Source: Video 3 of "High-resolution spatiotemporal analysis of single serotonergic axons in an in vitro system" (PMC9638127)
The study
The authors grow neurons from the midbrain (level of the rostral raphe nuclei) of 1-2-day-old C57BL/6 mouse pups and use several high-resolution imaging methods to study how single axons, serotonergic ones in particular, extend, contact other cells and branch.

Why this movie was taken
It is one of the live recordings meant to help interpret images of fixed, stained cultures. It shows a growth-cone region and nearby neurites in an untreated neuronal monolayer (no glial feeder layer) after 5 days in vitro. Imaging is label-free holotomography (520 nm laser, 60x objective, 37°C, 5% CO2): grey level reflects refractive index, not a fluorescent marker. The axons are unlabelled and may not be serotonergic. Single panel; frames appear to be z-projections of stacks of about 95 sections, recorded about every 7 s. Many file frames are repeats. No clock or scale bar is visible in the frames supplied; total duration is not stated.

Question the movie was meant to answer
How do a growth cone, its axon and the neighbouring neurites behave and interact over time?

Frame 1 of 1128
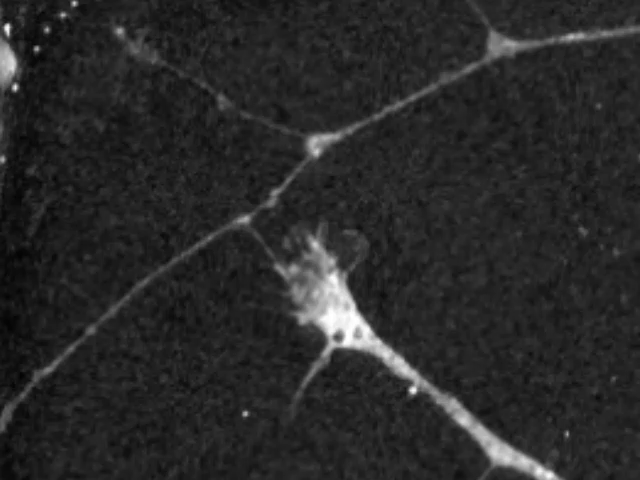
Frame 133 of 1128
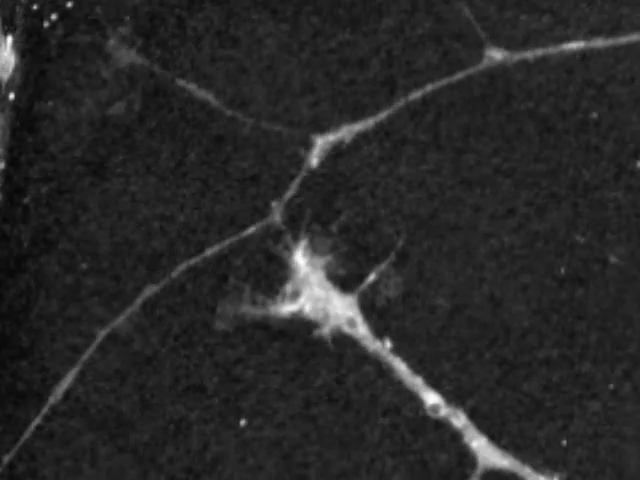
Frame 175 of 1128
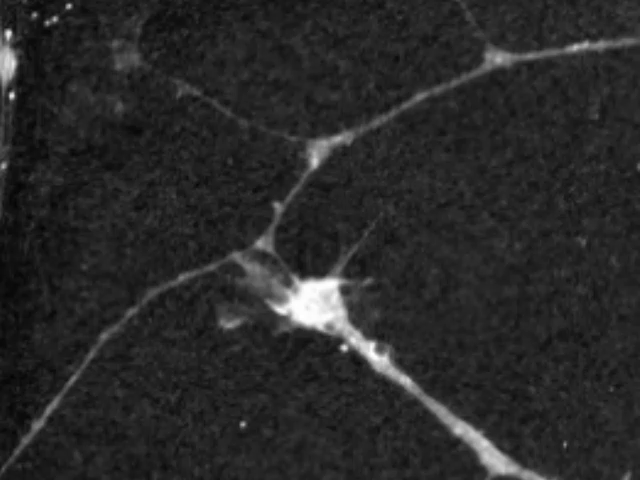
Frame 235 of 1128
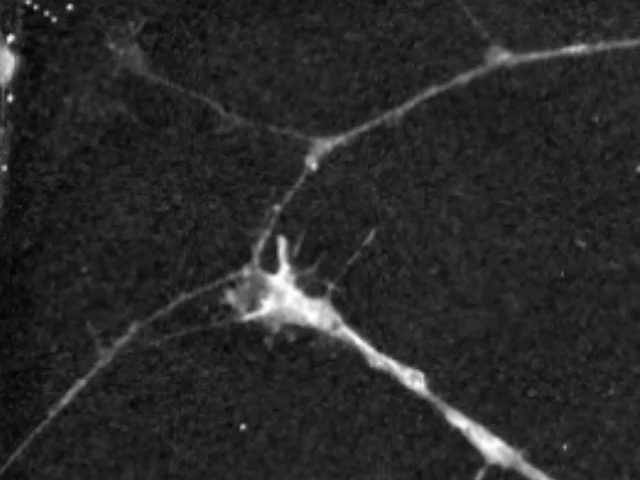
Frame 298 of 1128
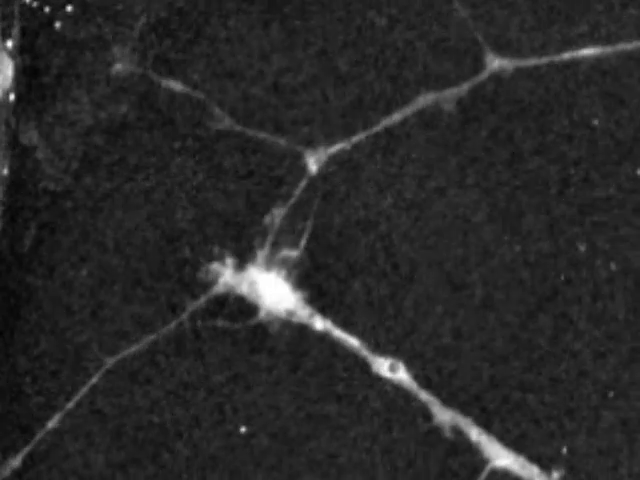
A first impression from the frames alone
The early nub and the later pivot particle are probably one substrate-fixed spot that repeatedly catches and releases the neighbour. Seen: after allowing for slow downward drift of the field, shared with an isolated background particle, the nub of frames 1-354 and the particle of frames 386-1126 occupy the same place. The arm runs through it early, lies beside it at about 386-547, bends on it at about 579-616, straightens, bends on it again at about 804-868, then leaves it behind from about 901. The notes treat these as two objects. Inference: a sticky particle or adhesion site on the glass sets where the neighbour kinks, and perhaps why the cone's early strands slid to that point. The nub's immobility would then report a local anchor and not stiffness of the neurite itself. Whether it is debris or an adhesion footprint left by the neurite is unknown.

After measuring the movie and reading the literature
One fixed spot holds, loses, regains a neurite
In one recording, a half-micrometre dot holds a neighbouring nerve fibre at a bend, lies bare for about five minutes while the fibre is pulled aside, holds a bend again when the fibre returns, and is finally left on a thin thread.

First, what cannot be settled: with no label and only a projected image, nothing here shows what the dot is made of or whether it sits on the glass. All that follows is one dot, one neurite and one loss and return.

When a growth cone drags a neighbouring fibre sideways, where does that fibre bend? Here, at a dot. The first reader suspected that an early nub and a later particle are one fixed object. The pixels support this. After registration on eight background particles (residual 0.1-0.4 px), the dot stays in a box of about 6 by 7 px throughout. It is hidden for about four scans and reappears within 2 px.

In all nine contact blocks where the fibre is clearly bent, the break lies within 6 px of the dot; these are stages of one episode and not independent cases. The bend is 10-14 degrees while the cone pulls one way. Then the fibre slips aside and the dot is bare for about 40 scans, five minutes, with a gap near 0.8 um at 540-580. Contact resumes at about frame 593. The fibre bends 24 degrees the same way, straightens, then bends 17-21 degrees the other way. The dot lies on the outer side of each bend, as something that holds the fibre would, and a passive post would not. From 877 the fibre leaves, a faint thread joins it to the dot, and the dot creeps 0.5 um towards it while reference particles move about 0.2 px.

Several results limit the story. At 579, which the reader counted as contact, the gap was still about 10 px. During the bare interval no thread as bright as the late one exists, which leaves sticky debris as a serious rival. At 833-847 the fibre had shifted as much at the dot as just above it, so it is the bend position and not immobility that singles out the dot. The cone's early strands stopped short of it. The return may have been a passive sweep.

The best explanation is an adhesion foot of the neurite. In Video 2 two of two beads on threads stay within about 3 px (without a drift reference), and the authors describe such feet and tethers. In Figure 8A they mark adhesion points near this region. What is left as new is one loss and one return at one site, absent from the two other live movies (0 of 2): a modest new case of a known kind. A membrane and adhesion stain, or the original z-stack, would separate foot from debris.

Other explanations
1. Sticky debris or coating particle (about 28%). For: other fixed particles lie in the field, the spot stood bare without a visible thread. Against: on the neurite from frame 1 and the bead of a thread at the end, though sticky debris could also draw out a thread.
2. Fragment left by the growing cone or a third process (about 8%). Against: present at frame 1, before the cone covered the site.
3. Two different objects (about 2%). Against: positions agree to about 2 px across the 4 hidden scans.
4. Passive post or no contact in z (about 2%). Against: the arm bends as if held from the outer side, in both directions, and a thread appears.
5. Registration artefact (under 1%). Against: residuals 0.1-0.4 px.
On the return itself: the cone may have swept the arm back passively; the -24 deg bend at the spot at 611-625 shows holding after return, not active catching.

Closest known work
PMC9638127 (opened): nearest. Same: fixed adhesion feet joined by stretchable tethers in the same cultures. Differs: shown on the advancing axon (Video 2); not a pulled neighbour, and no bare interval followed by bending at the same site. What is left as new is that one loss-and-return event.
PMC5478281 (opened, passages only): axon shafts zipper and unzipper as tension competes with axon-axon adhesion; substrate attachments and anchor points are mentioned. Differs: no tracked single substrate site lost and regained in the passages read.
PMC11473597, PMC9786993 (not opened, search openings only): vesicles on retraction fibres of migrating cells; a resemblance only.

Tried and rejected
Backward tracking and a free-width Gaussian fit: both drift onto the arm during overlap. First arm trace: showed the arm moving 4.5 px at the spot and equally from 6 to 36 px above it at 833-847, so displacement alone does NOT single out the spot then; replaced by the bend-position fit. Early cone strands sliding to the spot: they stop about 10-15 px below it, so a causal role is not shown. Hidden thread in the bare interval: none at the sensitivity that detects the late one. Video 2 debris references: tracker failed. Ten searches returned no closer case in titles and openings; a limited search.

